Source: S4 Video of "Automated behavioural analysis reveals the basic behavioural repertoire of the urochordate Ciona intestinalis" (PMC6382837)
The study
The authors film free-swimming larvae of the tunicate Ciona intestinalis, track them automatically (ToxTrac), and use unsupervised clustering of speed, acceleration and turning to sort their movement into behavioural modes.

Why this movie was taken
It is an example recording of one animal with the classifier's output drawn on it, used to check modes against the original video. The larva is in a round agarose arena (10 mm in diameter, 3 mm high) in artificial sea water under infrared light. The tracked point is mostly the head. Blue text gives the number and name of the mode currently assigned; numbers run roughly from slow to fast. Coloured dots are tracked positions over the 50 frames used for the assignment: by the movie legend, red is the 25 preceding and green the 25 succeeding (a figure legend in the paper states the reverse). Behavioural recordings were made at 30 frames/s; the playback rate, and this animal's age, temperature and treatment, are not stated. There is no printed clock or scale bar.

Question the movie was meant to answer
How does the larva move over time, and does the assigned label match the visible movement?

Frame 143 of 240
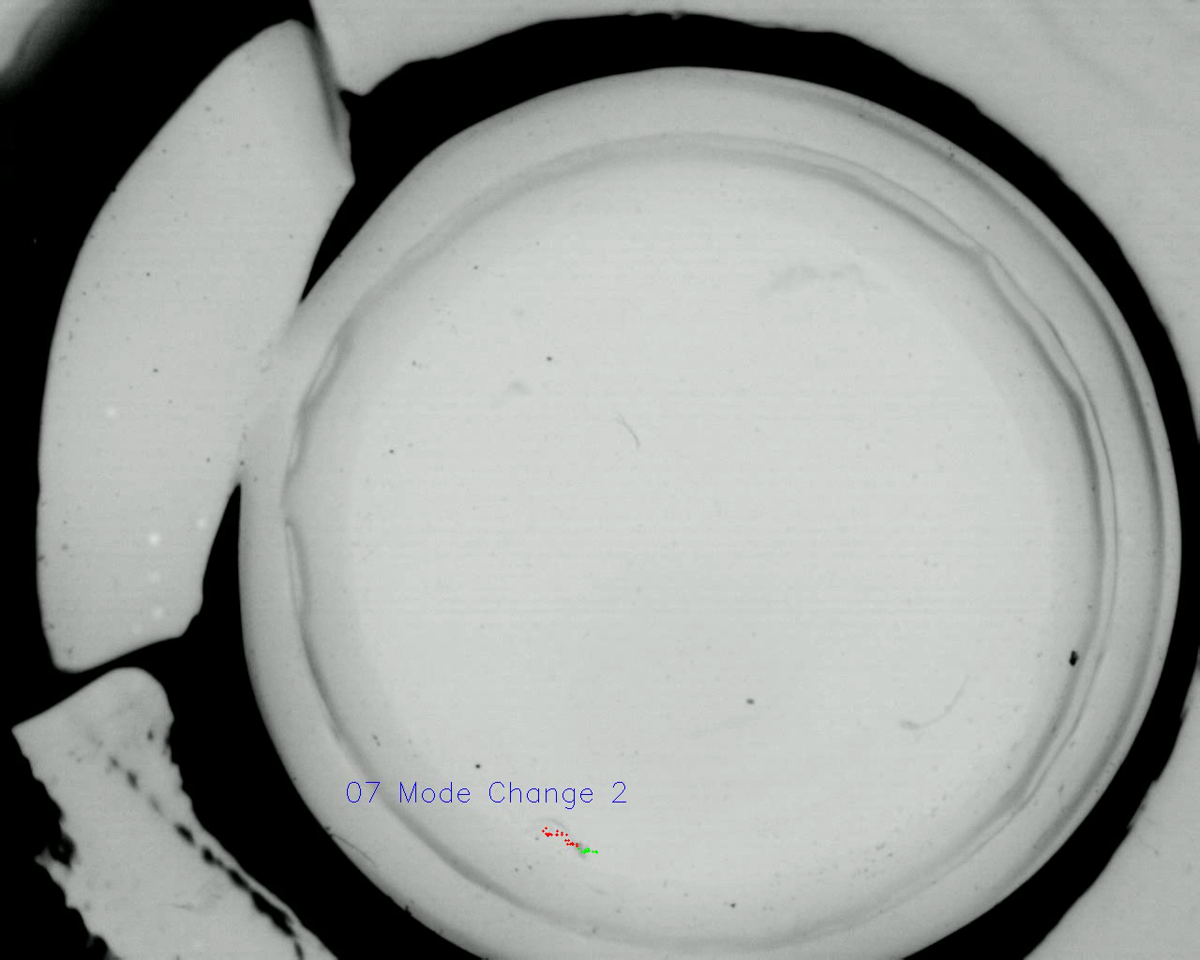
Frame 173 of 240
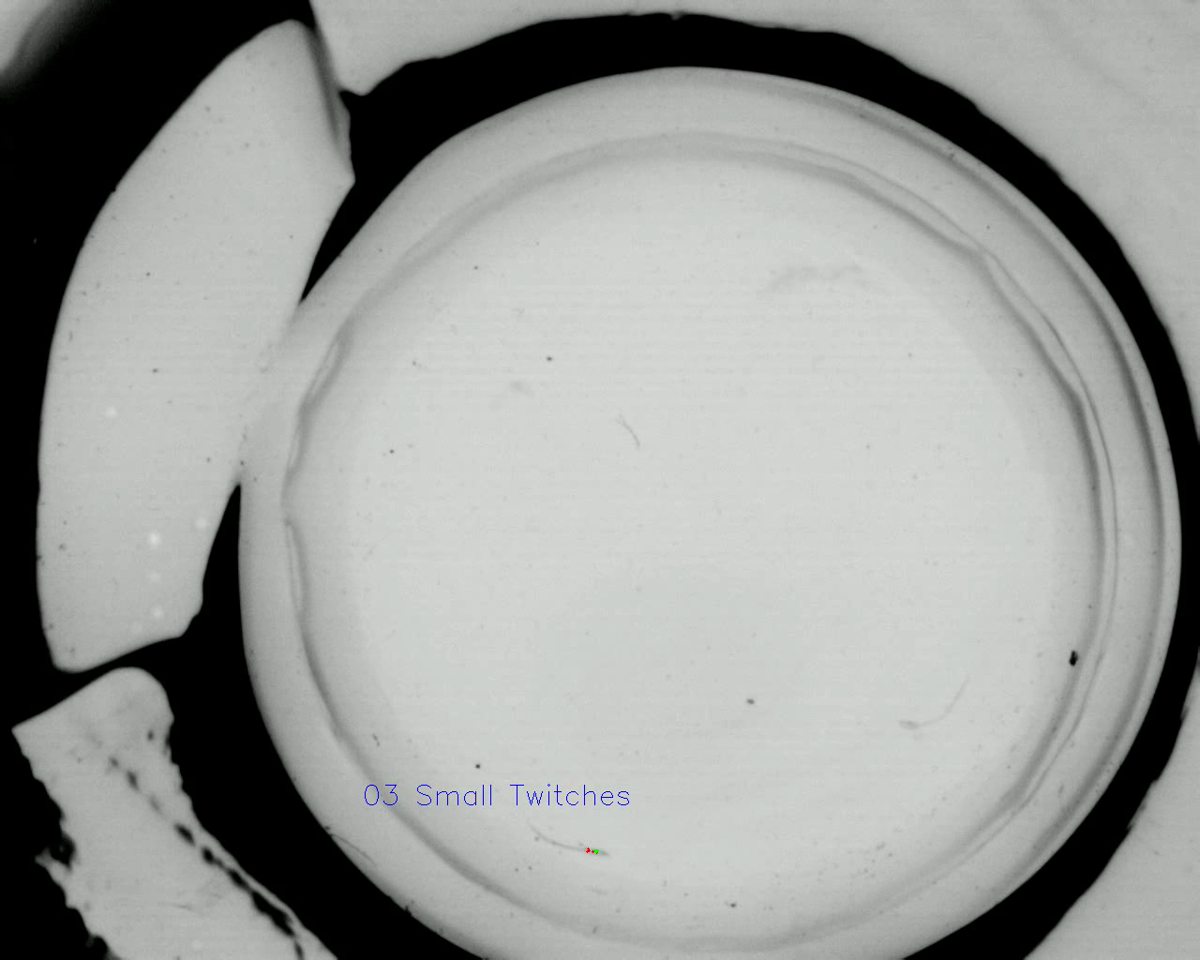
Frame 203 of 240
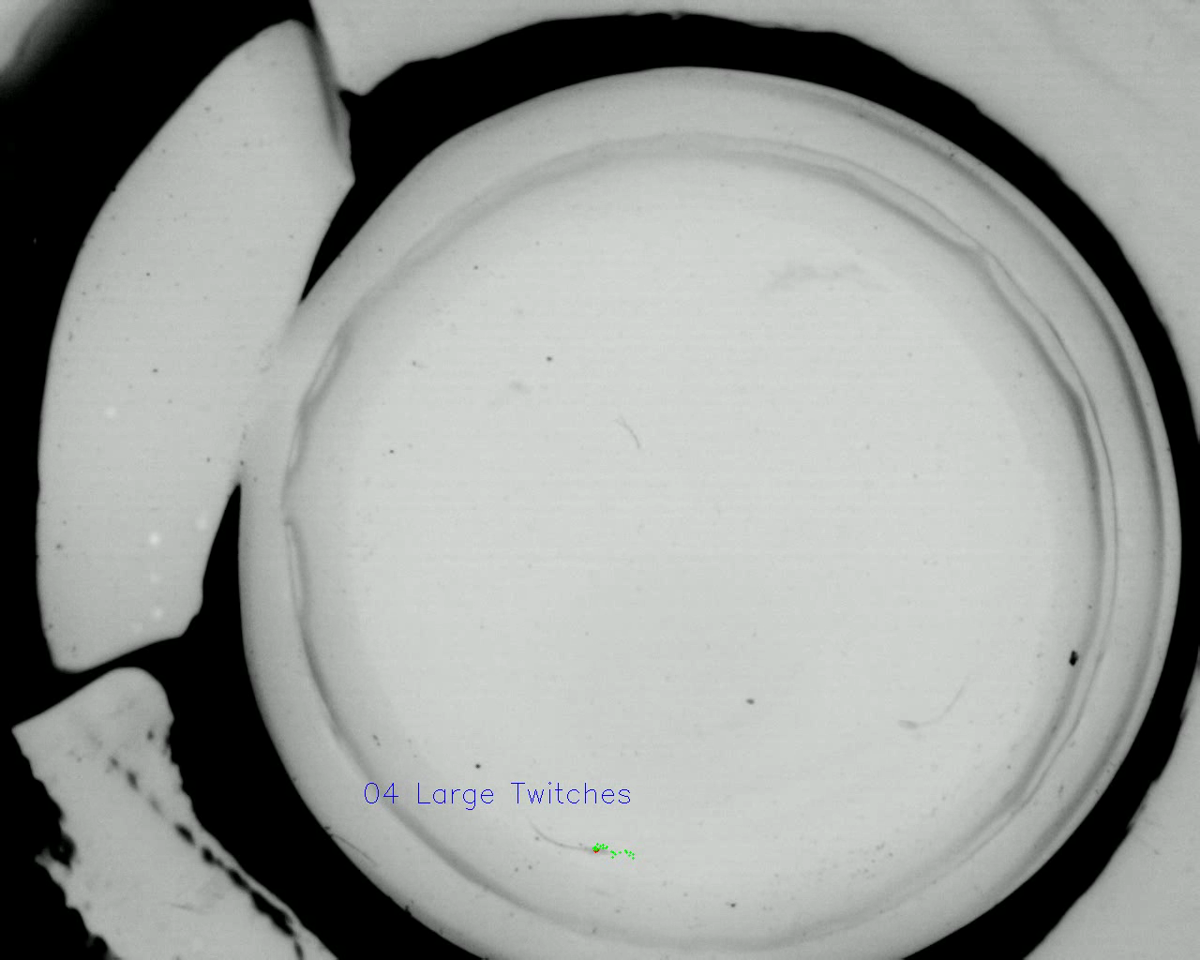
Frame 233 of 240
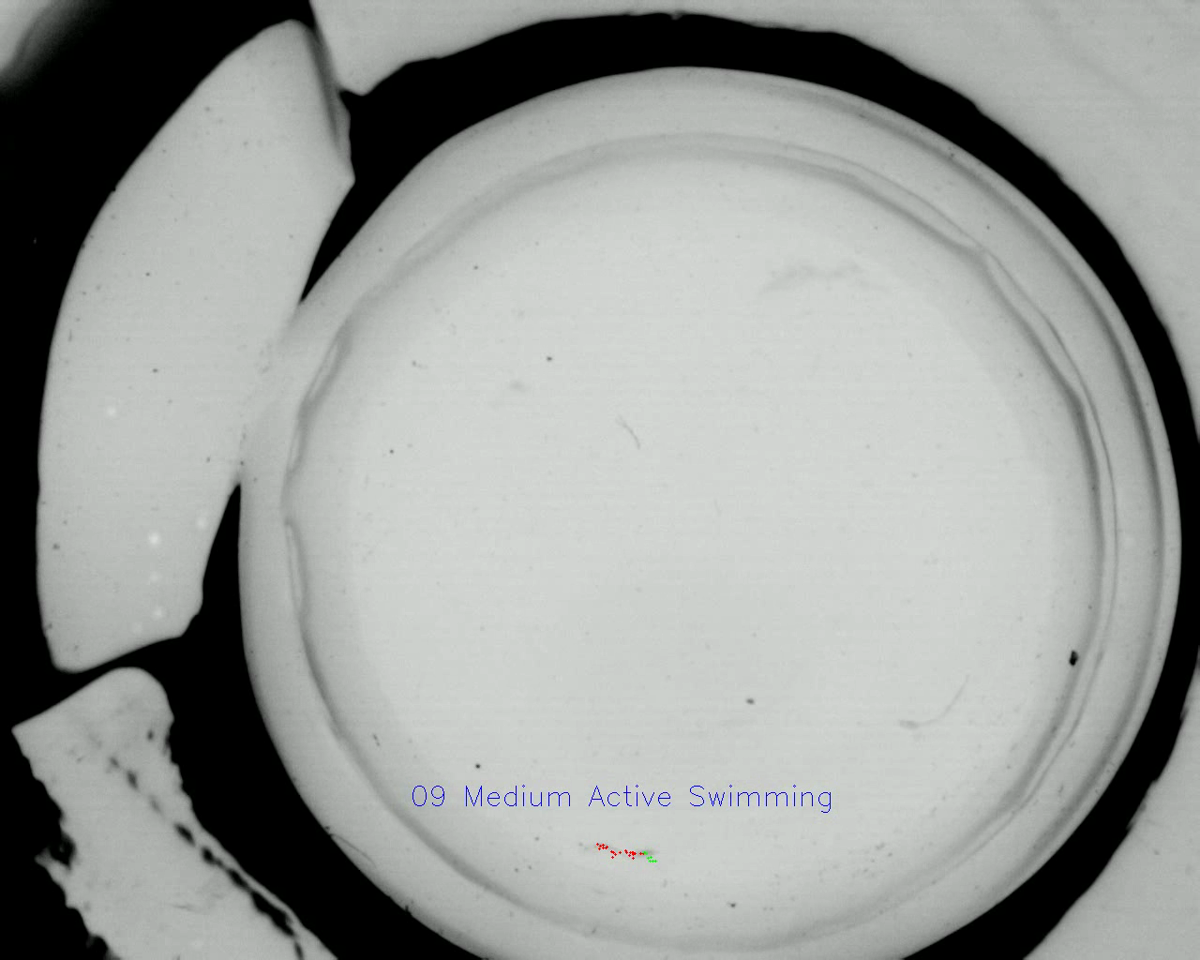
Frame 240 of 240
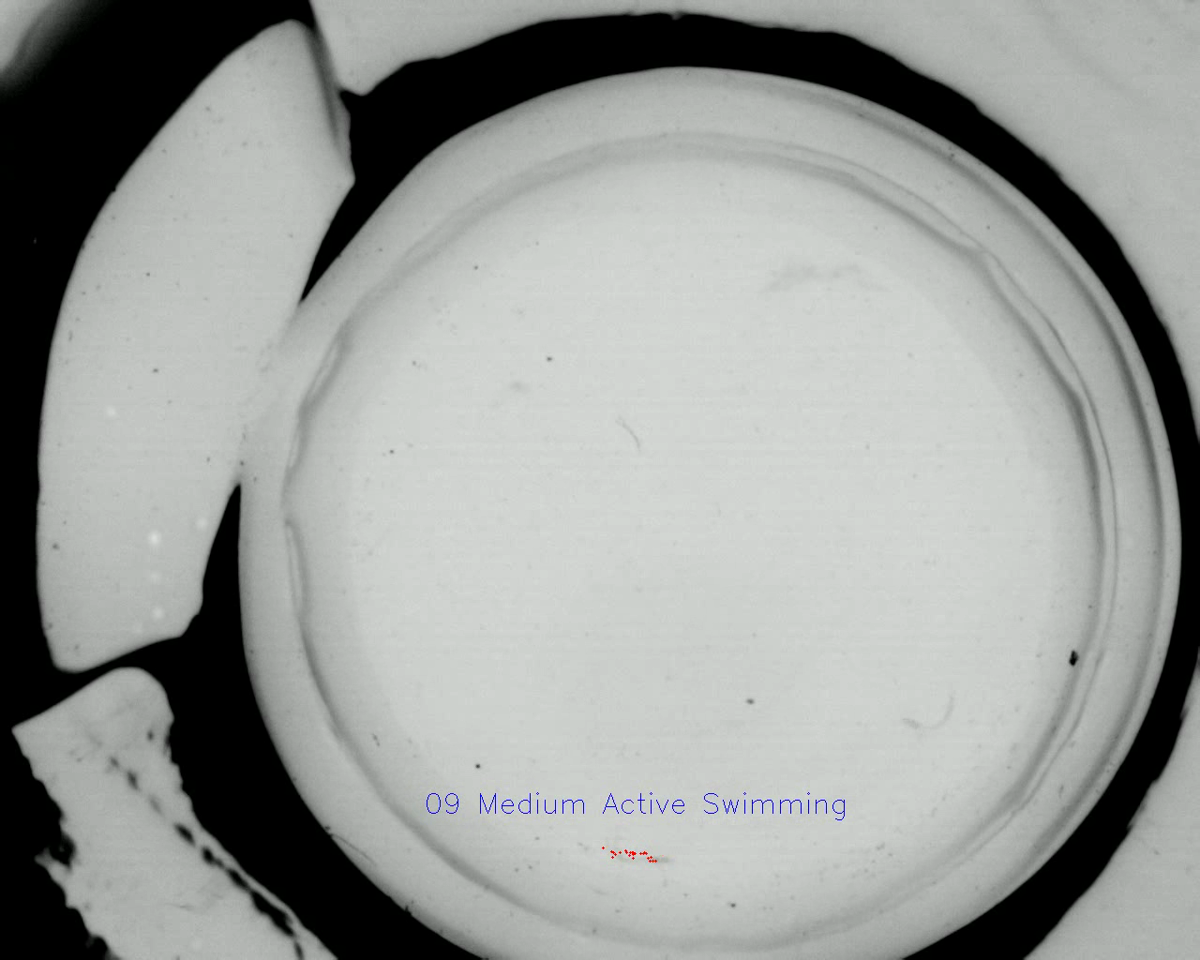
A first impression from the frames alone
Labels run through nearly the same sequence forward and then backward around the rest. Seen: the main sequence into the rest is Medium Active Swimming, Mode Change 2, Slow Active Swimming, Large Twitches, Small Twitches, Inactive. The sequence out is the reverse. The visible behaviour is not mirror-symmetric: an abrupt stop, then a delayed restart with a turning phase. Inference: within this episode the label largely reports how much movement the 50-frame window contains, so intermediate modes are not separate behaviours and do not distinguish stopping from starting.

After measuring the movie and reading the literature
Motionless larva labelled as twitching around a pause
In the one swim-rest-swim episode filmed, the software's labels step down and back up the same ladder and call a visibly motionless sea-squirt larva twitching or swimming for 36 of 50 frames, most likely because each label reflects movement averaged over 51 frames.

A Ciona larva swims along the arena edge, stops, rests and swims on. The printed labels go 09, 07, 08, 04, 03, 02, 01 and back through 02, 03, 04, 08, 07 to 09, an exact palindrome. The first reader's sequence is right, with Inactive 1 added at the centre. This is one animal and one rest; none of the four other movies has a complete one.

The animal does not pass through these behaviours. Tail beating ends by about frame 153 and resumes at about 204. Between, pixel change over the tail equals background (ratio 1.01), against 2.09 before and 1.65 after. Of these 50 still frames, 36 are labelled Slow Swimming or Twitches and 14 Inactive. In S3, where an animal really twitches, Large Twitches goes with a median 5-frame speed of 277 um/s; here it is 0 in the stop and 35 in the start.

The labels follow speed averaged over 51 frames. Each mode has its own band, nearly equal on both sides. Stop-side cut-offs predict 25 of 31 start-side frames, missing only near edges. Acceleration under the same label has opposite sign in and out, and turning differs, so here the modes do not tell stopping from starting.

The proposed test could not be run with the authors' classifier. In a stand-in, swimming spliced to a frozen position gave the whole ladder for holds of 51 frames or more and a truncated one for shorter holds; it is partly circular, using this movie's cut-offs. Separately, clustering a track made only of swimming and stillness produced intermediate clusters that mixed stops and starts with raw features but separated them when rescaled. That speed dominated the published clustering is therefore an inference.

Some results go against a wider claim. Cut-offs from other movies failed (20% correct). Shorter windows compressed the ladder without removing it, so the larva also slows a little. S5 repeats part of the ladder, but tracking fails in the middle, and distance alone does not order its labels. All 43 label changes among the seven modes were between neighbours, though many are flicker.

The paper states the window and that its data are 'not very discretised', shows overlapping speed clouds and plots compressed ethograms, but I found no statement of this consequence. Mixed-window errors are known from animal accelerometry. What is left is a worked example, useful to readers of the published mode proportions.

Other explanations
1. Real intermediate behaviours (slowing, twitches, rest, twitches, slow swim). Against: tail motion equals background through all 32 frames labelled 03 or 04; median 5-frame speed under 04 is 0 um/s in the stop and 35 in the start, against 277 in S3, where the animal twitches. For: a brief real slowing remains with short windows. As main cause about 4%.
2. Labels right but drawn with a time offset. Against: 50 still frames, 14 Inactive frames at their centre; a shift cannot shorten the rest. About 2%.
3. Repeated or frozen video frames. Against: background noise continues at its normal level. <1%.
4. Turning or acceleration, not speed, sets the labels. Against: acceleration reverses sign and turning differs between sides under the same labels. For: cut-offs did not transfer between movies and S5 is inconsistent with distance alone. About 4% as main cause here; a contribution elsewhere is open.
5. Mode 07 is a true transition state. Here it is the band between 08 and 09 and is seen on both sides; in S5 also between 08 and 09. It does coincide with windows that straddle a change, so the name is partly fair.

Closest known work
Nearest: PMC4267607 (crab plover accelerometers, 2014; opened, passages): fixed-time segments can be 'contaminated' by two behaviours, and change-point segments improve inactive and foraging classes. Same principle; different animal and supervised.
PMC11165886 (mixed segments, 2024; opened, passages): windows with more than one behaviour affect classification.
PMC9352054 (same group, 2022; opened, passages): calls lack of posture the major limitation of the 2019 study; uses posture motifs and HMM states, with accelerations, decelerations and rapid halts as motifs. Window averaging is not mentioned in the passages read.
PMC6382837 (source; opened): same window and data, without this conclusion.
PMC6386646 (abstract only): large windows may miss brief bouts.
Left as new: one worked example in the published Ciona modes, a palindromic ladder with 36 of 50 still frames labelled as movement and the same labels for stopping and starting. Nothing found in 6 searches describes it.

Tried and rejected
Transferring speed cut-offs from S1, S2, S3 and S5 failed (20% overall, 44% around the rest). S2 and S3 label bands overlap in speed (S2 mode 02 95-144, 03 104-159 um/s). S5 speeds are unusable after tracking loss, and a right-edge track did not rescue them; dot-cloud length did not separate 07 from 09 there. Shorter windows compress the ladder rather than abolish it. A check merged labels 01/02 and 03/04 and was replaced by a check, which merges 08 with 09; these were resolved by eye. One script ran out of memory. Whether modes 05 and 10 separate slowing from speeding was not tested.

